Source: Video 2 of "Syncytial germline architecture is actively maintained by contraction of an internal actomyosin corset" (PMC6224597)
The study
The authors examine how the shared-cytoplasm (syncytial) germline of living Caenorhabditis elegans hermaphrodites is organised. Germ cells sit around a common central cytoplasm, the rachis, and open into it through rachis bridges. The study uses imaging, laser cuts, gene and drug perturbations, and modelling.

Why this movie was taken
It is the photobleaching (FRAP) test of three proteins at the rachis surface. Three panels, left to right, show different gonads in mid-plane view, in greyscale: GFP::ANI-2 (an anillin adaptor protein), NMY-2::mKate (non-muscle myosin II) and PLST-1::GFP (an actin-bundling protein). Brightness reports the amount of tagged protein. No perturbation other than bleaching is mentioned. The dotted rectangle marks the area at the rachis bridge bleached with a 491 nm laser. Images are 30 s apart; the caption says 15 frames after bleaching, but the file has 20, so some may precede the bleach (not stated). No clock is printed. Scale bar 5 µm; playback 5 frames per second.

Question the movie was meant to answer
After bleaching, does fluorescence in the rectangle change over time, how quickly and how much, and does this differ between the three proteins?

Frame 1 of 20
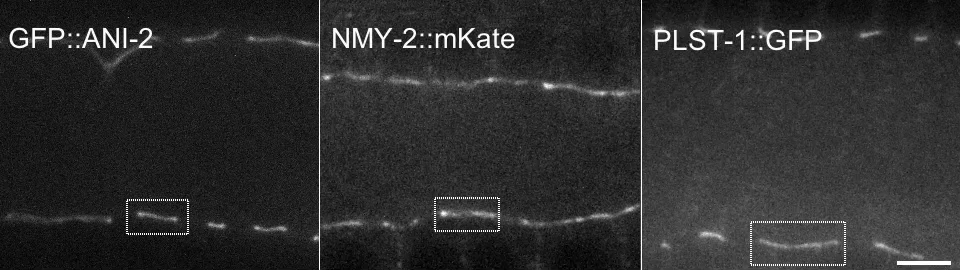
The rachis surface is lined here by a thin contractile cortex, cut in mid-plane so that it appears as two lines flanking the common cytoplasm, with germ cells lying outside them. ANI-2 and PLST-1 occupy segments separated by gaps; one ANI-2 stretch is long and fainter. The gaps are probably rachis bridges, where germ cells open into the rachis, and the segments the lining between openings. NMY-2 forms a more continuous, beaded line, and faint NMY-2 streaks run outward from it, probably along the partitions between germ cells. One streak meets the middle of the NMY-2 segment in the rectangle, so that segment looks like the cap of a partition. Membrane-labelled gonads from the same study have this layout: partitions end on ANI-2 segments.

This actomyosin corset is known to pull inward against germ-cell membrane tension (PMC10112912). In other cortices myosin II pulls on actin, plastin bundles it and anillins link cortical components to the membrane. Bleaching tests how long each protein stays: recovery would mean unbleached protein arriving from cytoplasm or along the surface, whereas lasting darkness would mean stable binding.

All three proteins are still concentrated in the rectangles. ANI-2 and NMY-2 are there as bright as nearby segments, while the PLST-1 arc is continuous but somewhat dimmer than its neighbours, so the gonads appear to be in their pre-bleach state. The PLST-1 gonad also shows more diffuse signal in the rachis, possibly a soluble pool available for exchange, although autofluorescence or display contrast could contribute.

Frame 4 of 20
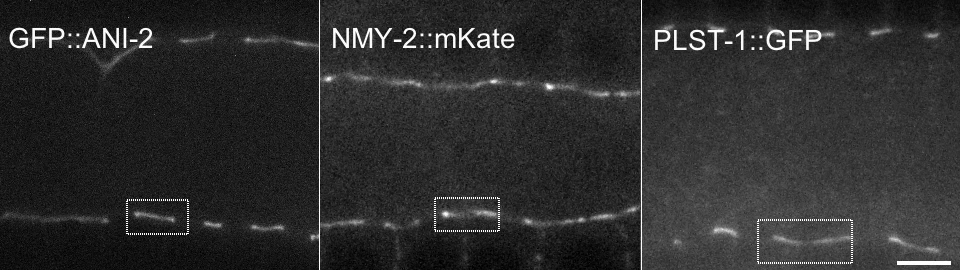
The rachis lining keeps its layout over these 90 seconds. None of the three proteins shows the abrupt loss inside its rectangle that a bleach would cause, so this still looks like the pre-bleach baseline. ANI-2 holds its level almost exactly. Constant brightness does not mean the molecules are fixed: arrival and departure in balance would look the same, and only bleaching can separate the two.

PLST-1 changes most. The middle of its arc fades to roughly half while the ends and the bright neighbour change little, so the arc begins to look like two segments. Plastin may be leaving a sparsely labelled stretch of cortex, or the arc's centre may be slipping out of focus. NMY-2 also thins between its bright focus and the neighbouring band, where an outward streak meets the lining, perhaps from small local rearrangement of myosin. The partition-like NMY-2 streaks remain in place, so the cell arrangement is unchanged.

In the PLST-1 gonad, segments on both sides of the rachis shift the same way by about 1 µm, with spacing largely kept. That fits movement of the whole gonad or worm rather than plastin flowing along the cortex.

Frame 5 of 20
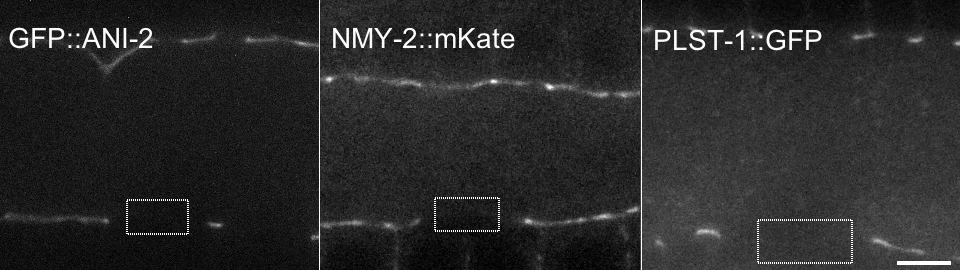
The cortical ANI-2, NMY-2 and PLST-1 in the rectangles have now been bleached: all three segments go dark within one interval, to a few per cent or less of their earlier level, while most neighbouring segments stay bright. This is optical loss of fluorescence. The proteins are probably still there, and the intact lining on either side, with no recoil or widening of the rachis, argues against a cut. Frames 1–4 were therefore the baseline, and this is the first frame after bleaching.

The PLST-1 gonad has drifted along its axis again, both sides together, but too little to carry the segment out of the rectangle, so its darkness is real. Diffuse PLST-1 in the rachis beside the rectangle has also dropped by about a fifth, while the rachis farther away has not. The bleach has therefore hit plastin in the cytoplasm too, and unbleached protein has not yet mixed in; if this pool is soluble, it should refill quickly.

One ANI-2 segment outside the rectangle, two along, has vanished at the same moment, and the segment between them has lost about a quarter. Both losses are most simply explained by bleaching beyond the drawn rectangle.

Any return to the cortex now has to come from unbleached molecules; none is evident yet.

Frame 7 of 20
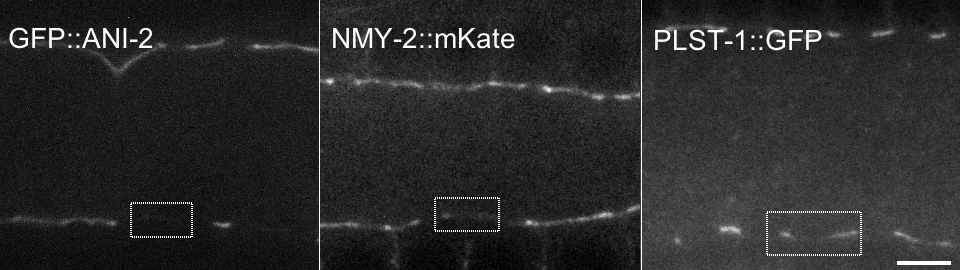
PLST-1 is being replaced fastest. Within 30 s of the bleach image it returns to roughly 40% of its baseline on the cortex, and to about half by 60 s. NMY-2 returns more weakly, to about a fifth, as a small focus and a faint line, while ANI-2 remains almost absent, with a trace just above the noise.

Diffuse PLST-1 beside the rectangle has mostly refilled within the first 30 s. An immobile autofluorescent background would not do that, so a mobile plastin pool reaches the bleached cortex quickly. NMY-2 and ANI-2 have much less diffuse signal to draw on.

The returning PLST-1 keeps its spacing from the bright segments on either side as the gonad drifts, so unbleached neighbours have not simply slid into the rectangle. It reappears at both ends of the arc together, where plastin was richest just before bleaching, while the middle stays dark. This favours binding from the soluble pool at existing sites, probably bundling actin with short-lived attachments; exchange from out-of-plane cortex is also possible. Elsewhere, L-plastin at focal adhesions recovers 89% in 20 s (PMC2821400), so cortical replacement here is fast but not at that limit. ANI-2 may be bound more stably.

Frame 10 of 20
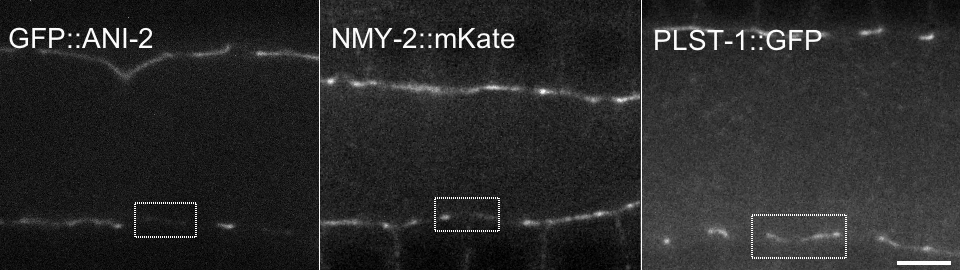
PLST-1 continues to exchange on the rachis cortex. By 150 s after the first bleached image it has regained about three quarters of its baseline. Its two returning segments approach their neighbours' brightness, although one neighbour has itself dimmed by about a third, so part of that catch-up is probably focus. A thin PLST-1 line now joins the segments into a shallow arc, most clearly in the last two frames. The arc was continuous at the start of the movie, so the dark middle is sparsely labelled cortex that refills late or comes into focus.

NMY-2 recovers more modestly, from about a fifth to over a third of its baseline. Myosin accumulates mainly at one compact focus, where it was also brightest before bleaching, with a faint line beside it, so local binding sites or filament assembly probably govern where it returns. A partition-like streak points at the dim stretch between the two, so both lie on the cap of one partition.

ANI-2 is still a weak trace but is rising steadily, from about 7% to 16% of its baseline. The ANI-2 segment lost outside the rectangle returns at the same slow pace, which fits bleaching there better than a focus change. The bleached cortex keeps its place between its neighbours, without visible collapse.

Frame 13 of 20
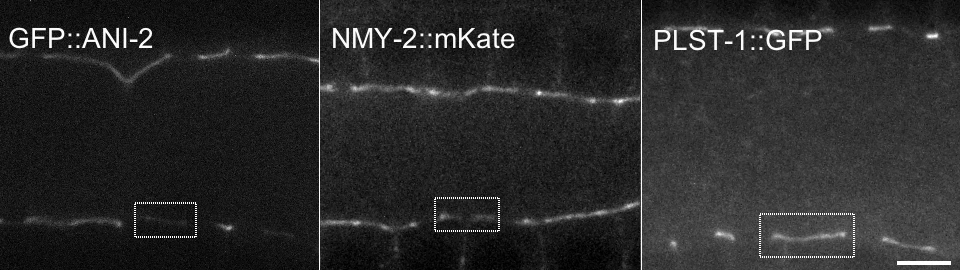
PLST-1 has refilled its bleached cortex. By 240 s after the first bleached image it is back at its baseline level or slightly above, and the dim stretch between its two segments has filled in, leaving an almost continuous line close to its neighbours in brightness. The rectangle has been moved along with the drifting gonad, so the same cortex is still being followed.

NMY-2 gains little overall, levelling off near two fifths of its baseline. Its compact focus persists at first, then dims slightly by the last frame, while the faint line beside it strengthens a little, so myosin is becoming more evenly spread although the focus remains the brighter site. On the unbleached opposite surface, a diffuse NMY-2 stretch resolves into brighter foci. Myosin is probably redistributing or turning over locally there too, though focus could contribute, so a changing focus is not itself a measure of recovery.

ANI-2 creeps up to about a fifth of its baseline, with no sign yet of levelling off. That is consistent with much slower replacement at the cortex than for plastin.

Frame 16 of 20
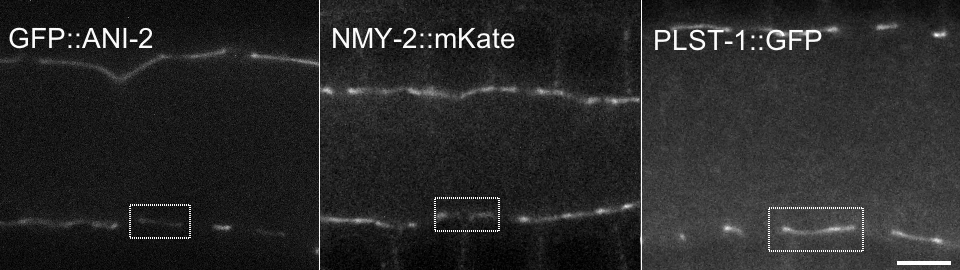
PLST-1 exchange appears to have reached a plateau. From 240 to 330 s after the first bleached image, the bleached cortex keeps a continuous line about as bright as its neighbours, slightly above its baseline, while small bright spots shift along it. Arrival and departure of plastin are probably back in balance, with local actin density setting where it concentrates.

NMY-2 remains partial at about two fifths of its baseline: two faint stretches persist with a dim gap between them, and the total changes little. The gap sits where a partition-like streak meets the lining.

ANI-2 is still far below its neighbours but not static. It climbs from about a fifth to just over a quarter of its baseline, and its trace becomes more continuous, while the long unbleached ANI-2 stretch does not brighten. ANI-2 is therefore probably exchanging slowly, with most of the cortical pool staying put over minutes.

On the opposite ANI-2 surface, a gap beside the inward fold becomes bridged by a thin line within one interval, as the fold becomes slightly shallower. This sudden change is probably tissue movement or refocusing rather than new ANI-2 recruitment, so a gap in one plane need not be a stable bridge opening.

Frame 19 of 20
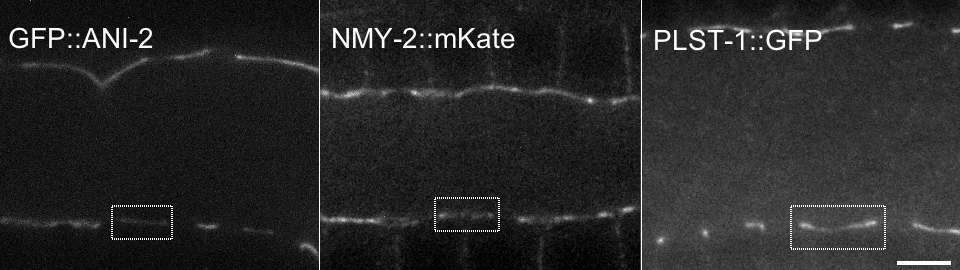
PLST-1 is now redistributing within its recovered cortex rather than accumulating. From 330 to 420 s after the first bleached image its total slips back by nearly a fifth, to about its baseline, because the middle of the bleached arc fades to around half while its two ends stay bright, the brightest spot shifting to the end beside the gap. This resembles the two-segment pattern just before bleaching, so new plastin has probably found the same preferred sites. If the gaps are bridge openings, these ends would be their rims, where actin may be denser; a small focus change could also thin the middle, and one neighbour dims a little too.

NMY-2 extends into the dim stretch between its two patches, forming a faint row of small foci, but stays below its neighbours. This suggests continued slow or partial exchange, with myosin assembling at several sites.

ANI-2 gains a little more, reaching about a third of its baseline, and the bleached segment outside the rectangle rises with it. Its opposite fold sharpens again as both surfaces drift together, so the earlier flattening was not a lasting change of shape.

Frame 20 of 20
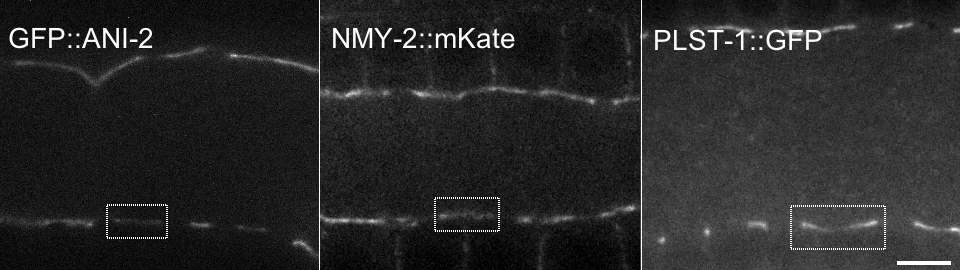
The rachis cortex ends the movie with its three proteins at different stages of replacement, and little changes in this last interval. At 450 s after the first bleached image, PLST-1 is at about its baseline level and still concentrated at the two ends of its arc, with a dimmer middle. The same pattern stood just before bleaching, which favours preferred binding sites, probably denser actin, though a similar focus at both times would also give it. NMY-2 holds a faint row of foci at somewhat under half its baseline and below the adjacent cortex, while ANI-2 is a thin trace at about a third. Both ANI-2 surfaces slide the same way with the fold kept, so this is whole-gonad drift rather than cortical flow.

The lining therefore probably combines a slowly exchanging ANI-2 scaffold with partly exchanging myosin and rapidly exchanging plastin, keeping its form while its components turn over. Another germline study also found slow NMY-2 recovery, but none for ANI-2 (PMC6467243), and the CYK-4 layer of the lining did not recover in 5 min (PMC6056237). With one gonad per protein, and possible differences in bleach depth and free pool, the ranking is firmer than any rate.

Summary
The germline's rachis is lined by a thin actomyosin cortex that holds its form while its molecules exchange at different rates. Through the 90 s baseline (frames 1–4) ANI-2, NMY-2 and PLST-1 kept their layout, although the middle of the PLST-1 arc faded. Bleaching darkened the chosen cortex by frame 5 (0 s), with no visible recoil. It also dimmed diffuse PLST-1 beside the rectangle by about a fifth and erased an ANI-2 segment outside it.

Diffuse PLST-1 mostly refilled within 30 s. Cortical PLST-1 reached about 40% of its baseline by 30 s, three quarters by 150 s and full level by about 180–240 s, then shifted within its arc, ending bright at both ends and dimmer between. NMY-2 returned first as a focus with a faint line beside it, then as a row of weak foci, levelling near two fifths. ANI-2 rose slowly, from almost nothing to about a third by 420–450 s.

A likely explanation is that plastin binds actin briefly and refills from soluble protein, myosin filaments exchange partly, and ANI-2 forms a slowly exchanging scaffold. The gonads drifted, but the surrounding segments largely kept their spacing, so sliding of unbleached cortex does not explain the recovery.

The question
Yes: fluorescence returns, and differently for each protein. PLST-1 recovers fastest and almost completely, half by about 60 s. NMY-2 recovers partially, about a third by 120–150 s and somewhat under half by 450 s. ANI-2 is slowest: about 3% at 30 s, 16% at 150 s, 27% at 330 s and 33% at 450 s. Frame 1 gives the pre-bleach state, frame 5 the bleach, frame 7 the early difference, and frames 10, 16 and 20 the divergence.

The movie answers clearly for the early ranking in these three gonads, but only partly for speed and extent. By the end NMY-2 and ANI-2 lie close together, separated more by their time course than by their final level. The fractions compare background-subtracted cortex with frames 1–4, without correction for focus, and PLST-1 and its neighbours varied for other reasons. One gonad per protein cannot show variability, and bleach depth and free pools may differ.

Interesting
First, PLST-1 ends the movie concentrated at both ends of its arc (frame 20), as it was just before bleaching (frame 4). If the adjacent gaps are bridge openings, plastin may prefer actin-rich rims. I am moderately sure of the pattern, less of its cause. Imaging PLST-1 with an actin marker in three dimensions would test this.

Second, ANI-2 recovers slowly but steadily, and a second bleached segment outside the rectangle does the same (frames 5, 10, 16, 20). Another study reported no recovery of germline ANI-2 (PMC6467243). I am fairly sure of the rise here, unsure whether it is binding from cytoplasm or spread along the lining. Bleaching patches of different sizes would separate these.

Third, the unbleached ANI-2 surface keeps an inward fold throughout, although its depth and the continuity of the line beside it vary (frames 1, 10, 16, 20). The fold could mark a germ-cell partition pulling or pushing on the lining, or an oblique view of a bridge. I am sure it persists, unsure what it is. A membrane marker with z-stacks would show its shape, and a local laser cut its tension.

